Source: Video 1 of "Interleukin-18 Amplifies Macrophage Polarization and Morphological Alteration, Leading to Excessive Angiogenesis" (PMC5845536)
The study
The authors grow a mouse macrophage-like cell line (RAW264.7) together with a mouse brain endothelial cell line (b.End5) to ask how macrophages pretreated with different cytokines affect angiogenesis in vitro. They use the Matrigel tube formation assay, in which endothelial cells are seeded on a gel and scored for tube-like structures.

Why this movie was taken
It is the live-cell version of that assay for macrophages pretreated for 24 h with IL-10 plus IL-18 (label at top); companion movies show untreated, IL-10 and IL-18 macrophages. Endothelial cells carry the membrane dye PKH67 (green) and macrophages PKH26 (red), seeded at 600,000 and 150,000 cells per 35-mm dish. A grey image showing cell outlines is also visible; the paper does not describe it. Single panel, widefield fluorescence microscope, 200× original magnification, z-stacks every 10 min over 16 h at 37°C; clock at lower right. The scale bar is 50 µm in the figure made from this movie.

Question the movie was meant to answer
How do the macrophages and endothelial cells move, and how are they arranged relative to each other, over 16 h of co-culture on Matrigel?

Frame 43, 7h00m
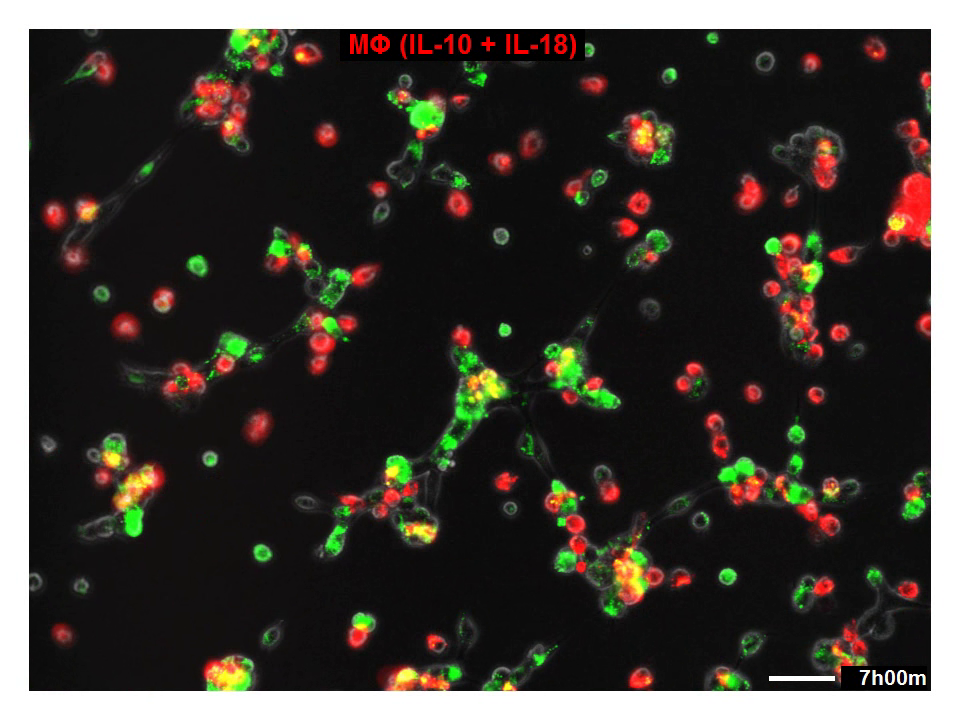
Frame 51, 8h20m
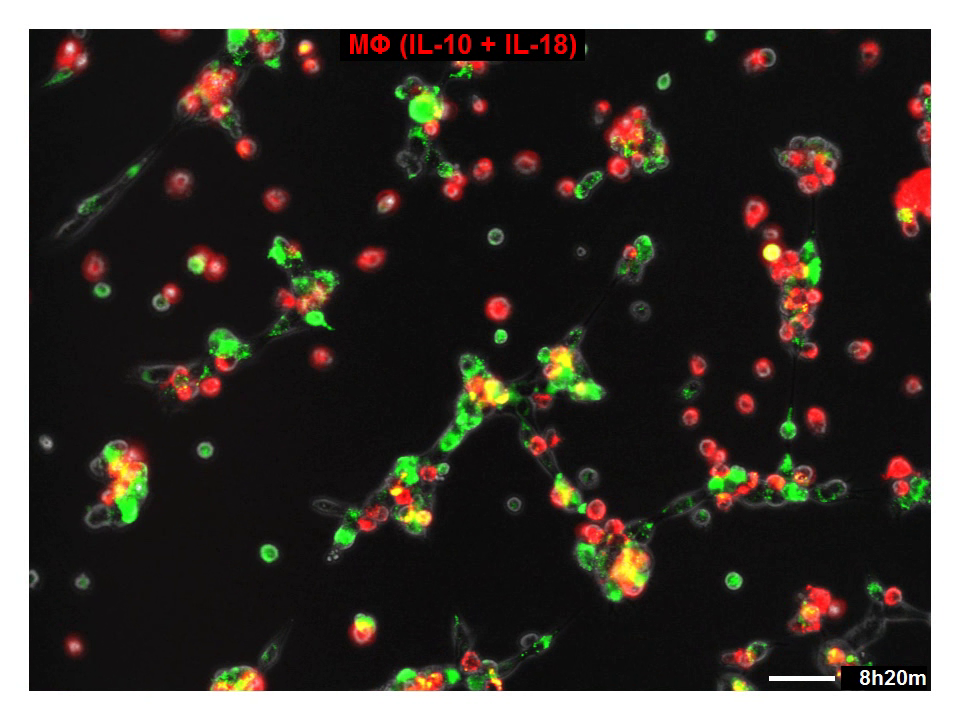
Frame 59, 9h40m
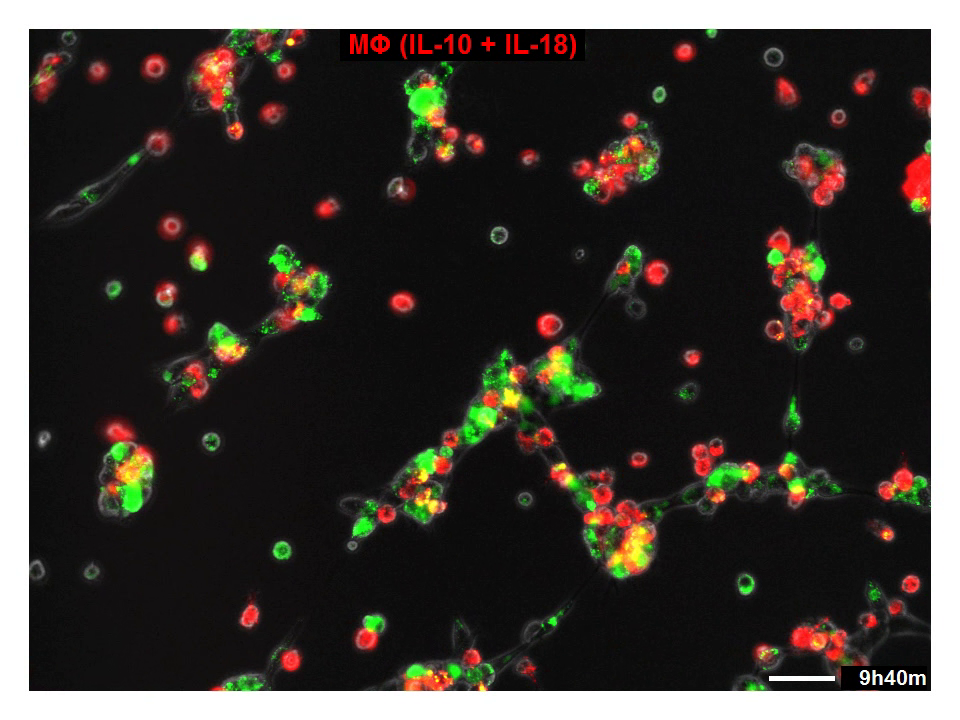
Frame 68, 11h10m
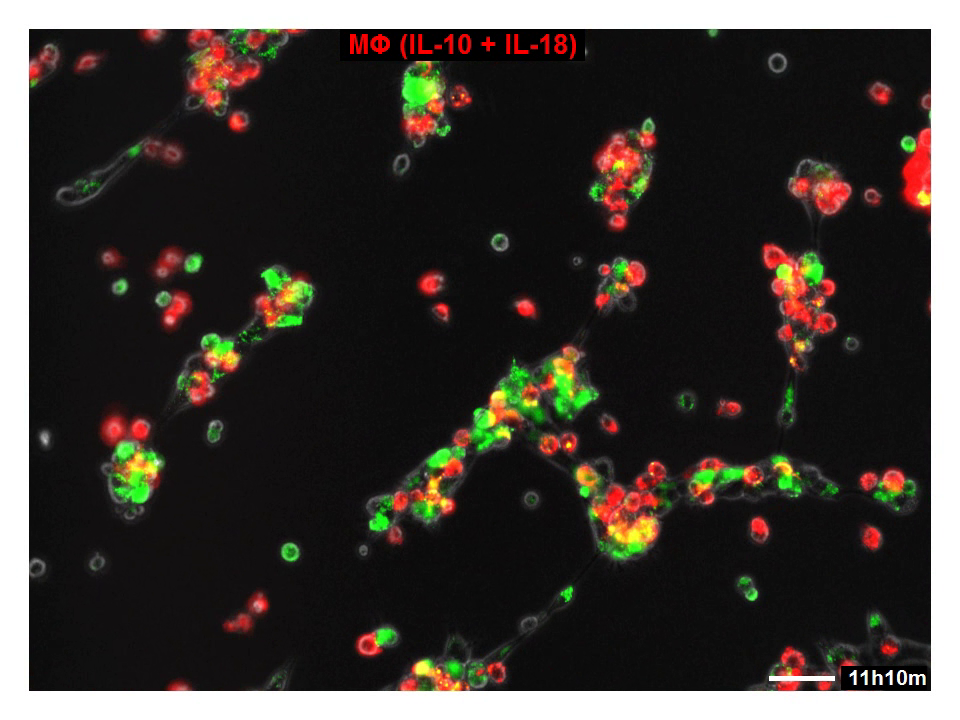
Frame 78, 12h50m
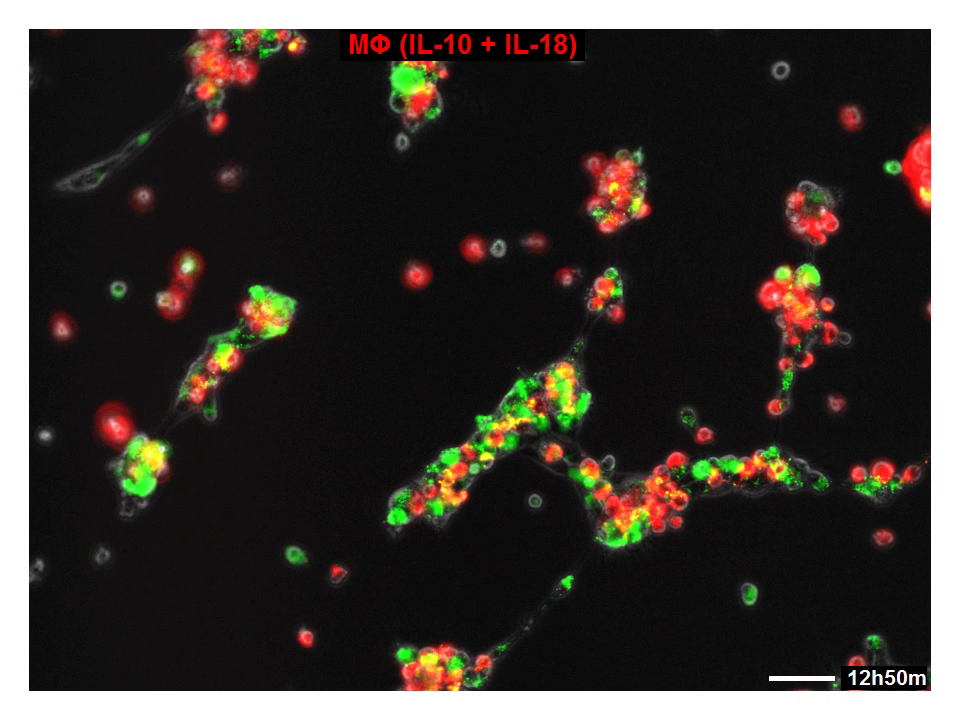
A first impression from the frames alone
Fine lines visible by about 7–8 h forecast which structures are joined at 16 h. Seen: hair-thin lines span three largely cell-free gaps by about 6h50m–8h20m. Each gap later shortens, tapers or gains cells along the same line, and by 16h00m each pair is joined or nearly so. Inference: the lines may be taut gel, or thin processes, that set the later network layout, with cells filling a scaffold already laid out. Known: endothelial traction can align matrix and guide later extension. The possible novelty is that topology may be fixed about 8 h before cells fill it, in a co-culture where macrophages also use the lines. Three lines in one field is a small sample.

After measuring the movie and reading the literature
Thin endothelial threads precede the joining of clumps
Hair-thin threads, apparently grown by endothelial cells, link neighbouring clumps by about 8 hours, and in a small partly blinded count 10 of 11 threaded gaps were joined at 16 hours against 20 of 47 thread-free gaps, so threads favour joining but are neither needed for it nor a guarantee of it.

Two tests that would settle cause, cutting single threads and imaging labelled gel with a membrane marker, cannot be done from movies. What follows is timing and association.

Endothelial cells on soft gel reach out, touch and pull themselves into cords. The first reader saw hair-thin lines across three gaps by 7-8 h. All three are real: dark cores 5-9 grey levels deep in frames 51-59, against 0.4-2.5 in cell-free strips. Two were still free-ended at 6h50m and spanned only at about 7h50m-8h20m; the third spanned from about 6h10m. By 16 h two gaps had shrunk to 1 px and one to 15 px.

All three lines begin at tips of green endothelial cells and lengthen into empty space, so they are probably thin cell processes. This is inferred: the thinnest stretch has no measurable green, and electron micrographs show gel ridges as well.

The 'scaffold later filled' picture fits only one of three, where cells move along the line. The others shorten as bodies approach; one cluster travelled 87 px.

Do threads forecast joining? I scored 72 gaps from all four movies in shuffled, unlabelled crops before looking up outcomes. Threaded gaps were joined at 16 h in 10 of 11, thread-free gaps in 20 of 47, with the same direction for short and long gaps. Three things speak against a strong claim. Many thread-free gaps joined, including a neighbour closing from 55 to 1 px. In the main movie alone the count is 1/2 against 7/9. An IL-10 thread outside the sample stayed bare for 8 h. The scorer had seen the final frames, and gaps share clusters, so p = 0.025 is optimistic. Earlier automated detectors missed the named lines and are not relied on.

Threads occur with untreated, IL-10 and IL-18 macrophages too, so the combined pretreatment is not required.

The source paper shows such bridges in Figure 3B and presents the four movies in Figures 3A and S7 without scoring threads. The nearest opened paper, PMC4133044, describes strain lines bridging a gap that cells then follow; PMC6327038 shows traction-condensed matrix beneath networks on Matrigel.

What is new is only a small per-thread count in co-culture. A spanning thread is already a link, so forecasting from it is partly circular.

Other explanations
1. Gel strands laid first and used as tracks (about 20% as main identity). For: SEM gel ridges; published Matrigel condensation; no dye in the thinnest part. Against: free-ended growth from cell tips. Not separable without labelled matrix.
2. Threads add nothing beyond distance; neighbours join by general compaction (about 30%). For: thread-free gap 55 to 1 px; 20/47 thread-free gaps join; main movie 1/2 vs 7/9. Against: 10/11 vs 20/47, same direction in both length classes. Small, dependent sample.
3. Retraction fibres left behind by separating cells (about 5%). Against: forward growth into empty space in A, B, C.
4. Macrophage processes (<5%) for the three named lines. Source tips are green; red cells join B later.
5. Drift, display or focus artefact (<3%). Lines exceed clean null strips and persist for tens of frames; a lone cell stays within about 14 px, though late positions may include another cell.

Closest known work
Nearest: PMC4133044 (opened): simulated stretch lines bridge a gap, cells follow them, with bovine endothelial time-lapse said to resemble this; other connections break. Same: line first, then joining. Differs: lines are simulated strain; no Matrigel; no macrophages; no per-line score in the passages read.
PMC6327038 (opened): traction condenses matrix under networks on Matrigel; on synthetic fibres most connections form in the first 4 h; aligned fibres may guide extension. Differs: human cells, no macrophages, no per-line forecast in the passages read.
PMC9600603 (opened): endothelial clusters on Matrigel joined by highly strained tubes. No forecast.
PMC1871009 (Vernon and Sage 1995): not available; known only as cited in PMC4133044 for matrix ribbons radiating from endothelial cells.
PMC5845536 (source, opened): shows such bridges but no count.
Left as new: only the per-thread count against outcome in co-culture, 10/11 vs 20/47, which is small.

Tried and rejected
Three automated censuses. A check: paths followed cell edges and existing cords, rejected. A check: failed positive controls A and B (0.25, 0.24), rejected; its counts were line 2/3, intermediate 13/13, no line 48/132. A check: scored A 3.15 (cut-off 3.78) and B 0, and left out C, so also insensitive; counts 16/19 vs 54/145 joined (25-60 px: 13/13 vs 20/34; 60-95 px: 3/6 vs 21/55). Its three 'line but not joined' cases, viewed in a check, were two continuous cords misscored and one true bare thread.
Replaced by the partly blinded eye count. Its limits: one scorer who had already seen the final frames; crop identity could be guessed; outcome by automatic tracking with known errors; 'joined' includes joining through other parts of the network; gaps share clusters. Line A was forced in as a control and is the one thread miss (15 px apart at 16h); without it 10/10, and with the bare IL-10 thread added 10/12. B and C fell outside the length range of that count.
Drift was checked and rejected as the cause. B at frame 48 and some C null strips were contaminated by cells.

